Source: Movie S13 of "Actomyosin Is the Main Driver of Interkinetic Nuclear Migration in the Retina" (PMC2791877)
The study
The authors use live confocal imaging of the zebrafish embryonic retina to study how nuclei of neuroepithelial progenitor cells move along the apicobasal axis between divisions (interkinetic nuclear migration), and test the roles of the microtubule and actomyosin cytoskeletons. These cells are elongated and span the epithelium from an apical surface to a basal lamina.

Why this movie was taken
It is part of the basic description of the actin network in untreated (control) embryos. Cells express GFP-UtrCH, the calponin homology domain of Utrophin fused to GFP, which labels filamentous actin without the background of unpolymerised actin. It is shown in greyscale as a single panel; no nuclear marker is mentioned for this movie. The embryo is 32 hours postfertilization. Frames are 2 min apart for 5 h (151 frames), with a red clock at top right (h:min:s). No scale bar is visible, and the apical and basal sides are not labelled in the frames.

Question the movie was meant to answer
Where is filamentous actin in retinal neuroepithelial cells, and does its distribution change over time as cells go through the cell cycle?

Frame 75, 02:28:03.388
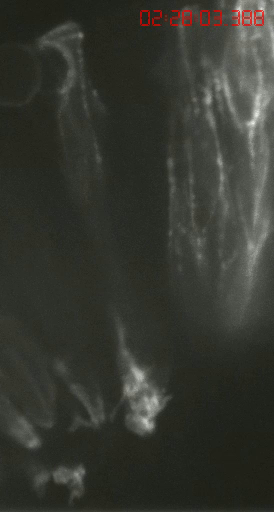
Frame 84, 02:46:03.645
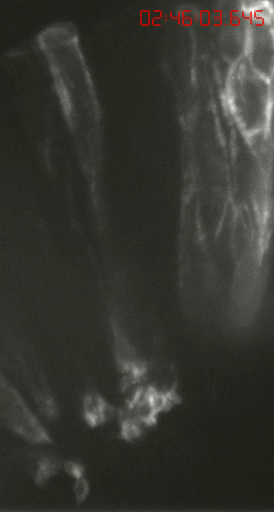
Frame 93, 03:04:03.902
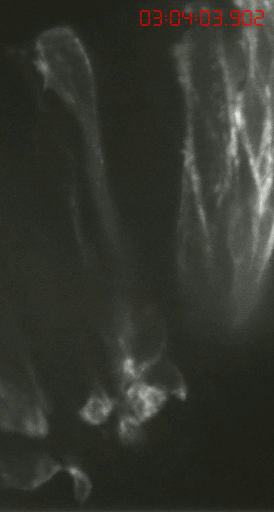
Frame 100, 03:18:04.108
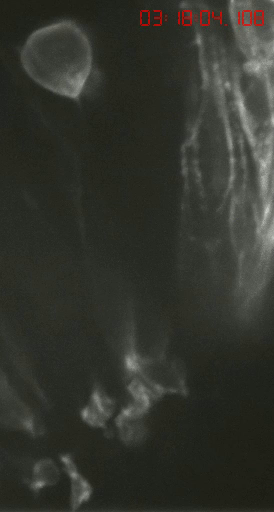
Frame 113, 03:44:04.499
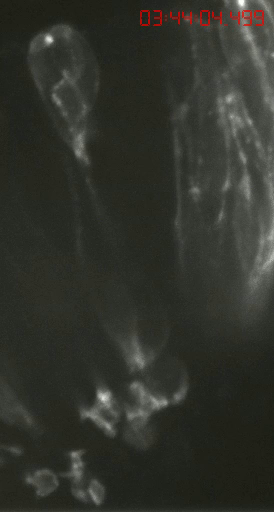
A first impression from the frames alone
An F-actin-rich tail of the basal process brightens, shortens apically and is gathered into the mitotic cell, while the endfoot beneath stays in place. Seen: at 03:04 the shaft is dim and traceable far basally. At 03:08 it is as bright as the body cortex and ends abruptly at mid-height. By 03:16 only a bright corner remains, yet an endfoot with a short stem persists at the basal side in line with the former shaft. Known: zebrafish retinal progenitors are generally reported to keep a thin basal process through mitosis. Inference: the cell may strip F-actin, and perhaps cytoplasm, from the process by a wave of contraction, leaving a membrane tether that this probe barely shows. Alternatives are real retraction, with the foot belonging to another cell, or a thinning shaft that leaves focus.

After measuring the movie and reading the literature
Actin leaves the cell's tail before division
In two of two zebrafish retinal cells that could be followed, actin in the long basal tail brightened, vanished from the basal end first and withdrew upward within minutes as the cell rounded to divide; the authors already show the withdrawal, and whether a bare membrane strand stays behind could not be tested.

Retinal progenitors span the epithelium and round up at the apical surface to divide. Whether the basal process is then withdrawn or only thinned is an old question. The first reader saw the actin-labelled process brighten, shorten upward and enter the rounding cell, leaving a foot. This movie has no membrane marker, no myosin and no z-stack, so it cannot test a surviving tether or a contraction wave.

The pixels confirm the observation. In frame 95 the upper shaft becomes 1.35-1.5 times brighter in integrated signal and narrower, while its lower part loses over 40%. The lower end then climbs from row 237 to 107 in ten minutes, and cleavage begins at frame 101. The rest of the field shows no step in brightness, sharpness or position, and a faint thread 25 px away keeps its contrast. A dimmer neighbour repeats it at frames 56-59, in one bright frame. So two of two followable cells show it, in one movie. The other movies opened cannot test it.

The interpretation is partly supported. Apical withdrawal of the actin signal is seen. Gathering alone is not enough: distal loss covers about 58% of the upper gain and whole-cell signal rises about 45%. A mitotic rise in cortical actin, known in fly tissue, could supply the rest.

The foot persists in one cell of one, but several measurements speak against a tether. Its brightest pixels dim by 30-40%. Seven averaged mitotic frames show nothing in the gap above about one grey level, and a neighbour's thread runs to the same foot cluster. Regrowth matches the old path at rows 200-230 but is 8-14 px off higher up. In favour, the upper stem hardly changes and joined this shaft earlier. Complete retraction, as in 40 of 40 human neuroepithelial cells, is at least as likely.

The source paper has the core. Its text says actin is absent from the basal process in mitosis, and Figure S3A shows this very cell with arrows following the tip up and then down. The passages read do not mention the brightening, narrowing or foot.

Verdict: real, seen in two cells, and in its main part already in the source. What is left is a brief brightening and an unresolved foot. A membrane label with the actin probe would settle whether the process is withdrawn or only stripped of actin.

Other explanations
1. Complete retraction of the process, the foot being wholly or partly a neighbour's (about 0.5 for the fate of the process; compatible with the actin withdrawal). For: human neuroepithelial cells do this in 40/40 cases; empty gap and shared foot cluster; dimming foot; regrowth partly off the old path. Against: stem at rows 290-315 hardly changes.
2. Local disassembly in the tail with assembly in the body, no transport (about 0.2, may coexist). For: total rises about 45%. Against: the tail itself brightens and narrows before it vanishes.
3. Shaft tilts or thins out of focus (about 0.1). For: single view, no stack. Against: steady references, bright lower end moving apically, second cell.
4. Gain or bleaching (<0.03). Against: background steady, right control 37.9 to 39.4 at 94->95.

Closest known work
Nearest: PMC2791877 (source; passages, Figures 6 and S3 opened): same cell, same apical loss and return of basal F-actin. Left over: transient brightening with narrowing (2 of 2 and 1 of 1 cells), the total-signal rise, and the foot (1 cell).
PMC5290330 (opened): human neuroepithelial cells shorten and fully retract the basal process as they round (40/40) and daughters regrow it; radial glia keep a thinned, nearly invisible fibre. Same behaviour; other species, GFP cell label rather than an F-actin probe.
PMC4359025 (opened): fly notum, 1.7-fold cortical F-actin rise at mitotic entry via Ect2/Rho/Dia. Same actin rise; no long basal process described.
PMC7342018 (opened): wing disc, mitotic nuclear movement needs Rok; no matching actin front in passages read.
PMC5702049 (abstract only): basal tethering of mitotic cells in intestinal organoids.

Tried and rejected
Global focus or gain jump at frame 95: rejected. Brightening from narrowing alone: rejected, integral rises. Gathering of tail actin as the whole source of body signal: not supported. Residual tether in averaged mitotic frames: not found, though the same average shows the neighbour's thread. Persistent left thread as this cell's tether: rejected, it lies beside the intact shaft in frames 86-96. Regrowth along the whole old path: narrowed to rows 200-230. Repeats in EB3 movies: unreadable. First script failed on an import.

